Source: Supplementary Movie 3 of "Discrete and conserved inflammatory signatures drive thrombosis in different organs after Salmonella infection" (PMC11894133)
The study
The authors infect mice with an attenuated Salmonella Typhimurium strain (SL3261, aroA mutant) and compare blood clotting in the spleen and liver, asking which cells and molecules are involved in each organ.

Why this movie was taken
It is one of a set of intravital recordings of spleen and liver, with and without infection, made to watch blood cells in living tissue. Here an anaesthetised male C57BL/6 mouse was imaged 24 h after intraperitoneal injection of 5 x 10^5 bacteria. The field is described as a blood vessel in the spleen; the vessel outline is not labelled. Antibodies were injected intravenously 30 min before imaging: CD49b (red, used to show platelets, though not strictly platelet-specific), Ly6G (blue, neutrophils) and F4/80 (grey to white, monocytic cells and macrophages). Single panel, confocal. The authors drew one magenta and two yellow circles to mark areas of interest; the colour difference is not explained. The printed clock runs from 0 to about 9 min 54 s. Scale bar 25 µm.

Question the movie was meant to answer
How are platelets, neutrophils and monocytic cells arranged in the infected spleen, and how do they behave relative to one another over time, including inside the circles?

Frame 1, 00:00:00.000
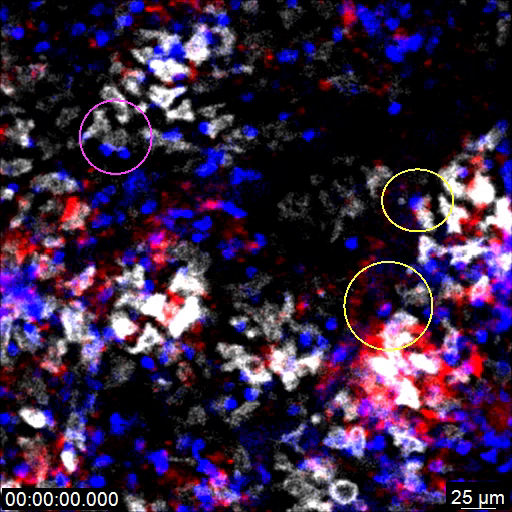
The infected spleen is holding neutrophils and CD49b-positive material, probably mostly platelets, among its F4/80-positive monocytic cells and macrophages. Normally, blood in the splenic red pulp percolates through open cords where macrophages clear old red cells and microbes, and the organ stores a large share of the body's platelets. Because the antibodies came in through the blood, they mainly mark cells the circulation can reach. At 24 h after Salmonella, the question is whether these cells merely pass one another or build lasting aggregates that could support clotting.

The tissue is already patchy. F4/80-positive cells form clumps, and the densest CD49b signal lies in and around some of them, most extensively in the cluster at and below the lower of the paired circles. Another clump, on the opposite side of the field, encloses a CD49b-rich core. Neutrophils are abundant, many of them single and rounded, others pressed against F4/80-positive cells. The lone circle holds F4/80-positive cells bordered by two neutrophils, with little CD49b. The sparsely labelled central zone may be vessel lumen, though unlabelled tissue would look the same. With no fibrin label and one time point, these are mixed-cell aggregates rather than proven thrombi; some overlap may be cells stacked in depth.

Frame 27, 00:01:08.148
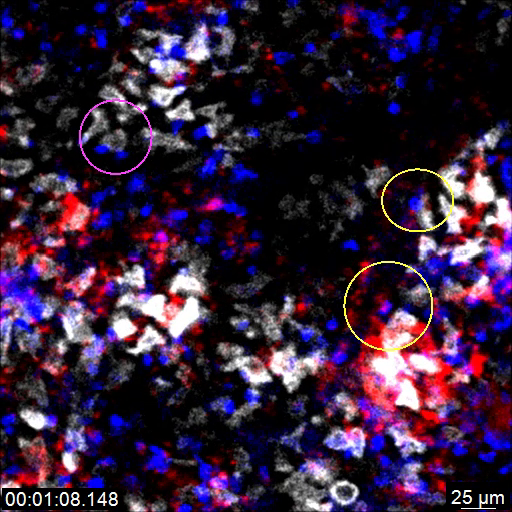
The infected spleen is gaining CD49b-positive material at one site while its other aggregates stay in place and neutrophils slowly reposition. Over about a minute the large F4/80-positive cells barely move, and the CD49b-rich cores stay lodged among them, so this material is retained rather than carried past in the blood. Adhesion to macrophages or trapping in the cords could both hold it.

Near the left edge, CD49b signal on and around one F4/80-positive cell rises by about half. Signal over the whole field does not rise to match, so platelets are probably accumulating locally, though a depth shift there could contribute. Small CD49b spots also become slightly clearer in the lower paired circle, where the neutrophil now carries strong CD49b overlap, probably a bound or overlying platelet.

Several neutrophils shift by roughly a cell width or less. Beside the lone circle one changes position, and a tight group on the opposite side of the field loosens, a pace that suggests crawling rather than free flow. In contrast, the neutrophil pair inside the lone circle and the neutrophil touching an F4/80-positive cell in the upper paired circle keep their places, with only small changes in shape or spacing.

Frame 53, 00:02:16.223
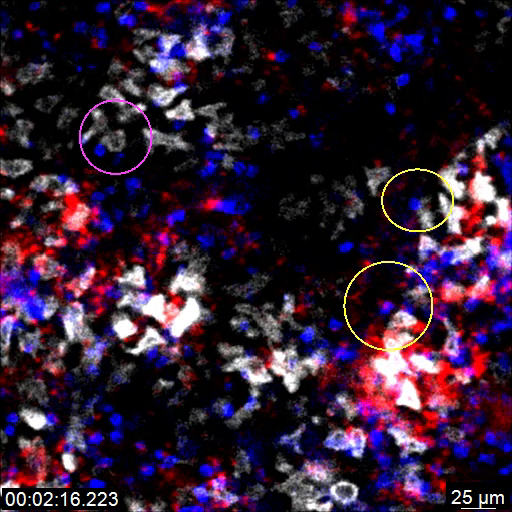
The infected spleen still holds its main CD49b-rich aggregates against F4/80-positive cells, while neutrophil contacts at their margins and elsewhere differ in how long they last. The large cluster below the lower paired circle keeps its architecture, so it has now outlasted two minutes, which favours adhesion or trapping over passing flow.

In the lone circle the neutrophil pair breaks up: one rounds up and stays beside the F4/80-positive cell, while its partner fades, probably by crawling out of the focal plane. By contrast, the neutrophil in the upper paired circle keeps its contact, suggesting firmer arrest. Near the midfield, neutrophil signal extends alongside a persistent CD49b-positive spot, possibly a platelet-neutrophil contact.

The small CD49b spots inside the lower paired circle dim, so my earlier suggestion of accumulation there is not supported; they may be loosely held platelets. Just outside it, CD49b signal strengthens over an F4/80-positive cell, through platelet binding, uptake or a small depth shift.

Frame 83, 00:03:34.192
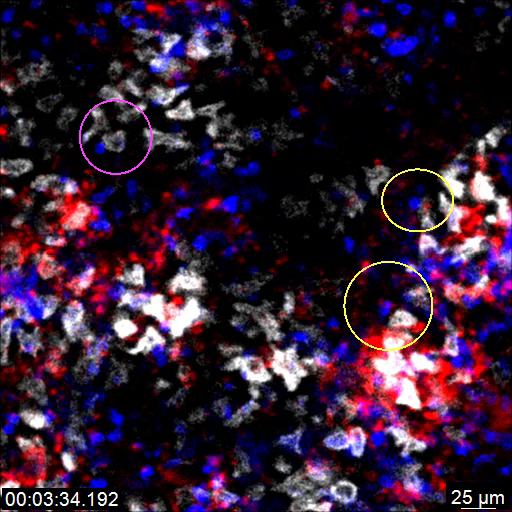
The infected spleen now separates firmly arrested neutrophils from mobile ones, while its CD49b-rich aggregates hold for a third minute. In the lone circle the remaining neutrophil stays against its F4/80-positive cell, and the neutrophil in the upper paired circle keeps its partner too. Contacts this long suggest adhesion, though narrow cords could also wedge cells together. In the lower circle, a neutrophil carrying some CD49b signal stays put, probably with a bound platelet or a little CD49b of its own.

Elsewhere neutrophils reposition: two singles leave the sparsely labelled upper region, and Ly6G signal grows within the CD49b-rich flank of the large cluster, consistent with a neutrophil crawling in or rising into focus. The midfield neutrophil becomes compact but remains beside its CD49b spot, strengthening the case for a lasting contact.

CD49b-positive material shifts unevenly. The F4/80-positive cell in the lower circle loses part of its overlapping CD49b signal, and the cell just outside loses about half of what it had gained. In the F4/80-positive clump beside the upper circle, CD49b signal instead fills more of the gaps between cells, the strongest gain of this interval. Platelets may be lodging there, but F4/80 signal is fading in the same clump, so the focal plane may be moving through it.

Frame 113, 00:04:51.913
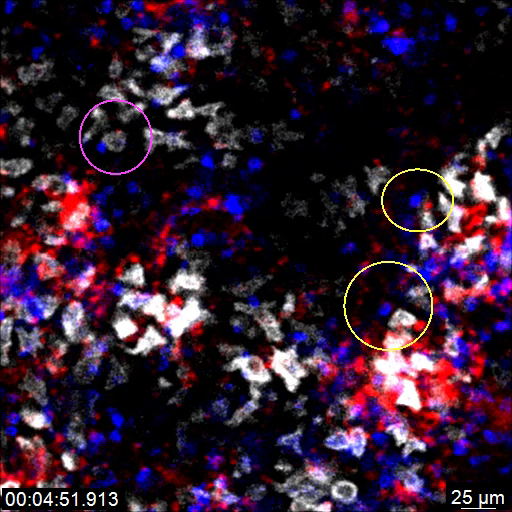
The infected spleen keeps its mixed aggregates anchored while CD49b-positive material is redistributed around them, gaining at some sites and thinning at others. Near the left edge, CD49b signal rises by about a quarter around an F4/80-positive cell that has held its place, consistent with local platelet accumulation, although a depth shift could contribute. The large cluster keeps its F4/80-positive framework, but CD49b signal thins where it enters the lower circle.

The long neutrophil contacts persist: those in the lone and upper paired circles barely move, and the midfield neutrophil stays beside its CD49b spot. In the lone circle a small CD49b spot, first faint around three minutes, now stands out on the F4/80-positive cell that the neutrophil touches, so platelet, macrophage and neutrophil may share one contact site. In the upper circle, a CD49b spot likewise sharpens on the F4/80-positive cell next to the arrested neutrophil, a second possible three-cell contact.

The lower-circle neutrophil also stays, but its CD49b overlap fades, favouring a loosely bound or overlying platelet over the neutrophil's own CD49b. Neutrophil arrest there therefore does not appear to need continuous platelet contact.

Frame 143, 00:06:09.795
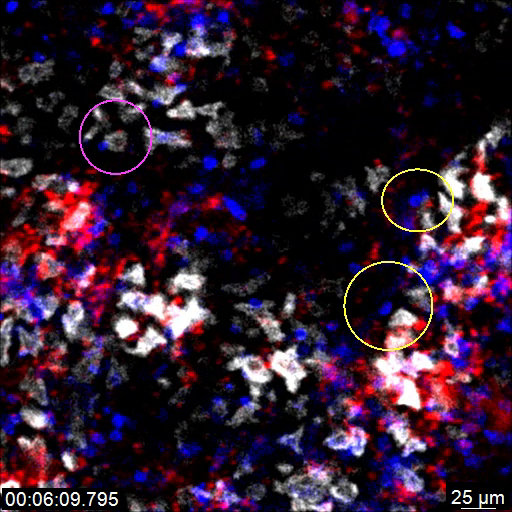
The infected spleen loses CD49b-positive material from its large cluster while the left-edge accumulation continues. CD49b falls by about a third along one flank of the large cluster, whose F4/80-positive cells keep their places. At the left edge, CD49b keeps rising slightly and spreads along the lower side of the F4/80-positive cell, reaching about twice its starting level. Platelets may be detaching at one site and lodging at another, though a slow tilt or depth shift could also dim one and brighten the other.

The neutrophils in all three circles stay near their partners. In the lone circle, the CD49b spot on the F4/80-positive cell persists opposite the neutrophil. In the upper circle, the adjacent CD49b spot fades while the neutrophil remains, weakening the possible stable three-cell contact there. The midfield neutrophil elongates beside its persistent CD49b spot, probably polarising or being squeezed without leaving.

Elsewhere, Ly6G signal strengthens over an F4/80-positive cell just outside the lone circle, where a neutrophil is probably crawling in or coming into focus. The two bodies of the upper neutrophil group become linked by a narrow Ly6G bridge without any rise in total signal, suggesting contact between neutrophils or a stretched cell rather than recruitment.

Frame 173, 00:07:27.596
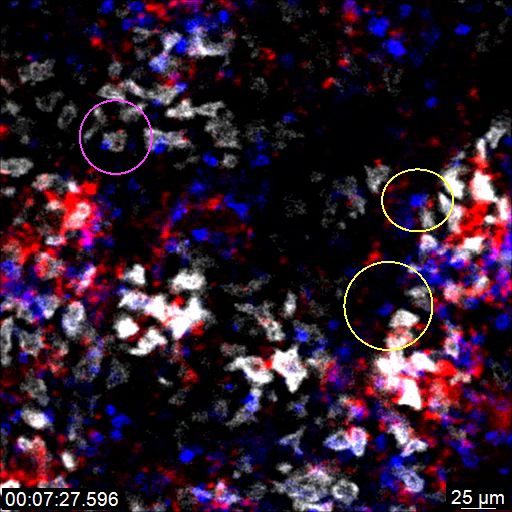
The infected spleen keeps its aggregates anchored past seven minutes, while CD49b-positive material gathers in the clump beside the upper paired circle. CD49b signal there rises by about a quarter between F4/80-positive cells and is now roughly double its level at the start. F4/80 signal has dropped in the same clump over that time, so platelet lodging and a shift in depth both remain possible. Near the left edge, CD49b slips back slightly and thins below the F4/80-positive cell, and a CD49b spot strengthens between two branched F4/80-positive cells. Since total CD49b signal stays level, this looks like redistribution rather than net thrombus growth across the field.

The Ly6G bridge joining the two upper neutrophil bodies narrows and they again appear as separate rounded cells, giving no support for swarming. Just outside the lone circle, Ly6G signal condenses into a compact body at the end of the F4/80-positive cell nearest the circle, probably a neutrophil crawling along that cell and rounding up.

The neutrophils in all three circles hold their places, although the lower one dims, perhaps by sinking slightly out of focus. The midfield neutrophil loses its elongated body, leaving fragmented Ly6G signal along a CD49b-lined arc; I can no longer be sure that the same cell keeps its contact there.

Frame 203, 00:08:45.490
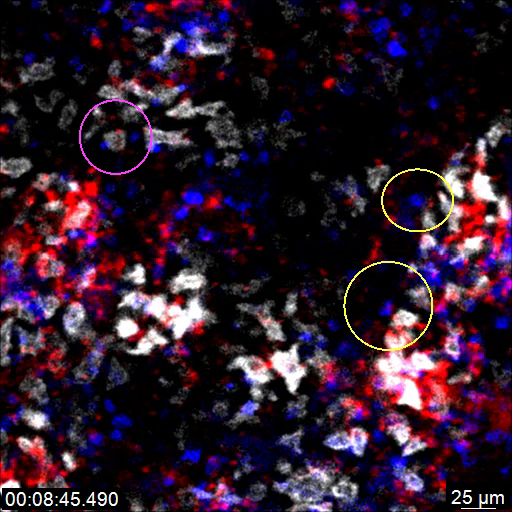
The infected spleen is reshaping the CD49b-positive flank of its large cluster while the F4/80-positive framework holds. A compact, rounded CD49b-positive body beside these cells loses its outline, and its signal becomes broader and more irregular along the flank. At roughly 10 µm it is too large for one resting platelet. It could be a platelet clump loosening and spreading, or a CD49b-positive NK cell changing shape or depth. Meanwhile CD49b signal begins to return in the gap between the two stacked F4/80-positive cells in the lower circle.

The lower-circle neutrophil brightens again in place, supporting a focus shift behind its earlier dimming, and it regains some CD49b overlap, so platelet contact there may be intermittent. The upper-circle neutrophil remains too.

In the lone circle, the original neutrophil and the CD49b spot both remain on the central F4/80-positive cell, now as a three-cell arrangement several minutes old. A small Ly6G-positive body becomes clear on that cell's opposite side, and the compact neutrophil waiting just outside the circle brightens and then begins to shrink at the rim. These two bodies are visible together, so the inner one is probably a separate neutrophil rising into focus.

In the midfield, compact Ly6G signal reappears beside the CD49b arc, but whether the original neutrophil has re-formed its contact is uncertain.

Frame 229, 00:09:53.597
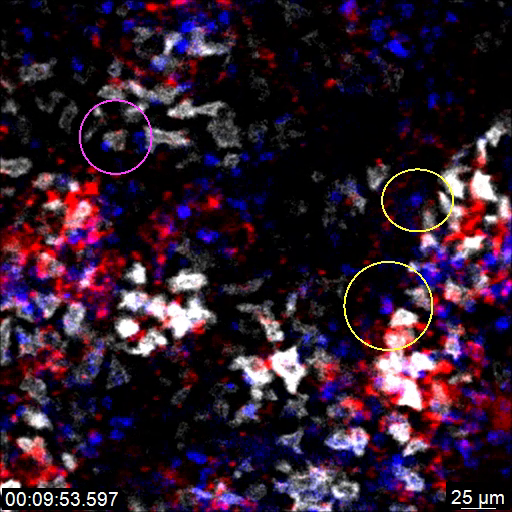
The infected spleen ends the recording with its F4/80-positive framework intact and CD49b-positive material still shifting around it. In the lower circle, the CD49b signal returning between two stacked F4/80-positive cells peaks early in this interval and then largely remains, probably platelets lodging in the gap. CD49b also strengthens below the left-edge cell, while the large cluster's outer flank thins and breaks up. Gain beside loss again suggests exchange or small depth shifts, not net growth across the field.

The lower-circle neutrophil stays and its CD49b overlap grows stronger, consistent with intermittent platelet contact. The upper-circle neutrophil also remains, fainter.

In the lone circle, the neutrophil at the rim squeezes round the end of the outer F4/80-positive cell and crosses into the circle over about a minute, where its Ly6G signal merges with that of the body already inside. Its steady passage along the cell surface supports crawling. The original neutrophil and the CD49b spot stay on the central F4/80-positive cell.

In the midfield, the large Ly6G body beside the CD49b spot disappears while the spot persists, so that contact was not durable and the CD49b material appears to be held independently. Over ten minutes, macrophage-associated aggregates outlast many neutrophil encounters, but clotting itself remains unshown.

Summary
The infected spleen holds F4/80-positive monocytic cells and macrophages as a nearly fixed framework, with CD49b-positive material, probably mostly platelets, lodged in and around it. The clusters are recognisable from 0:00 to 9:54, so adhesion or trapping, rather than passing flow, probably retains this material; images about 10 s apart cannot follow platelets in flowing blood.

The retained material is redistributed. CD49b around the left-edge cell rises by about half in the first minute, roughly doubles by 6:10 and then eases only slightly. It also increases in the clump beside the upper paired circle, most clearly by 7:28. The large cluster loses about a quarter, mainly between 4:52 and 6:10, and the opposite clump's core breaks up. Total CD49b signal stays level, so these are local gains and losses, part of which a slow depth shift could produce.

Neutrophils behave in two ways. One in each circle stays within about 6 µm for ten minutes, while others reposition within one or two minutes at a pace that suggests crawling. Total Ly6G signal falls by nearly half although the lower-circle neutrophil ends as bright as it began, so neutrophils leaving the focal plane probably add to any bleaching. In septic rats, macrophage depletion greatly reduced platelet aggregates in the splenic marginal zone, with less effect elsewhere (PMC6927931); this movie does not test that dependence.

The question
The movie answers this partly. CD49b-rich areas adjoin F4/80-positive clumps more often than chance placement would give, and neutrophils lie at their margins or scattered between them (0:00, 4:52, 9:54). In the upper paired circle, one neutrophil remains beside an F4/80-positive cell throughout, with a CD49b spot that comes and goes. In the lower, one neutrophil stays near the cluster with intermittent CD49b overlap. In the lone circle, a pair separates by 2:16 and one remains; a CD49b spot settles on its F4/80-positive partner by 4:52 and persists, and another neutrophil crosses the rim after 8:45. The companion recording of an uninfected spleen, only 16 s long, also shows CD49b concentrated on F4/80-positive clumps, with far less visible Ly6G; one other infected field shows no such concentration. The arrangement alone is therefore not a sign of infection, and display settings limit comparison of amounts. Direct contact, platelet identity and thrombus formation remain unproven without depth, a more specific platelet marker and fibrin.

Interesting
1. The left-edge cell gains CD49b while the large cluster loses it (0:00 to 6:10). Platelet retention may be controlled locally, by flow or macrophage state. In the companion GPIb recording of an uninfected spleen, platelet-marker signal also builds up over about an hour, so local gain need not mean infection-driven clotting. My confidence is moderate for the change and low for the cause. Z-stacks with anti-GPIb labelling and a flow tracer would test it.

2. CD49b signal forms an arc roughly 70 µm across in the midfield (4:52), whose left limb becomes beaded by 7:28 while its right limb brightens by 9:54. Platelets may line a vessel wall or the boundary of a splenic compartment, or endothelial cells may carry CD49b themselves. My confidence is low. Endothelial and platelet-specific labels, with a plasma dye, would separate these possibilities.

3. Two arrested neutrophils differ in their CD49b neighbours. In the lone circle, the spot on the shared F4/80-positive cell lasts more than five minutes; in the lower circle, overlap is strong at 1:08, nearly absent at 6:10 and strong again at 9:54 although the neutrophil stays. Arrest may not require continuous platelet contact. My confidence is moderate for position and low for mechanism, since overlap could reflect depth. Volumetric tracking during platelet depletion or integrin blockade would test this.

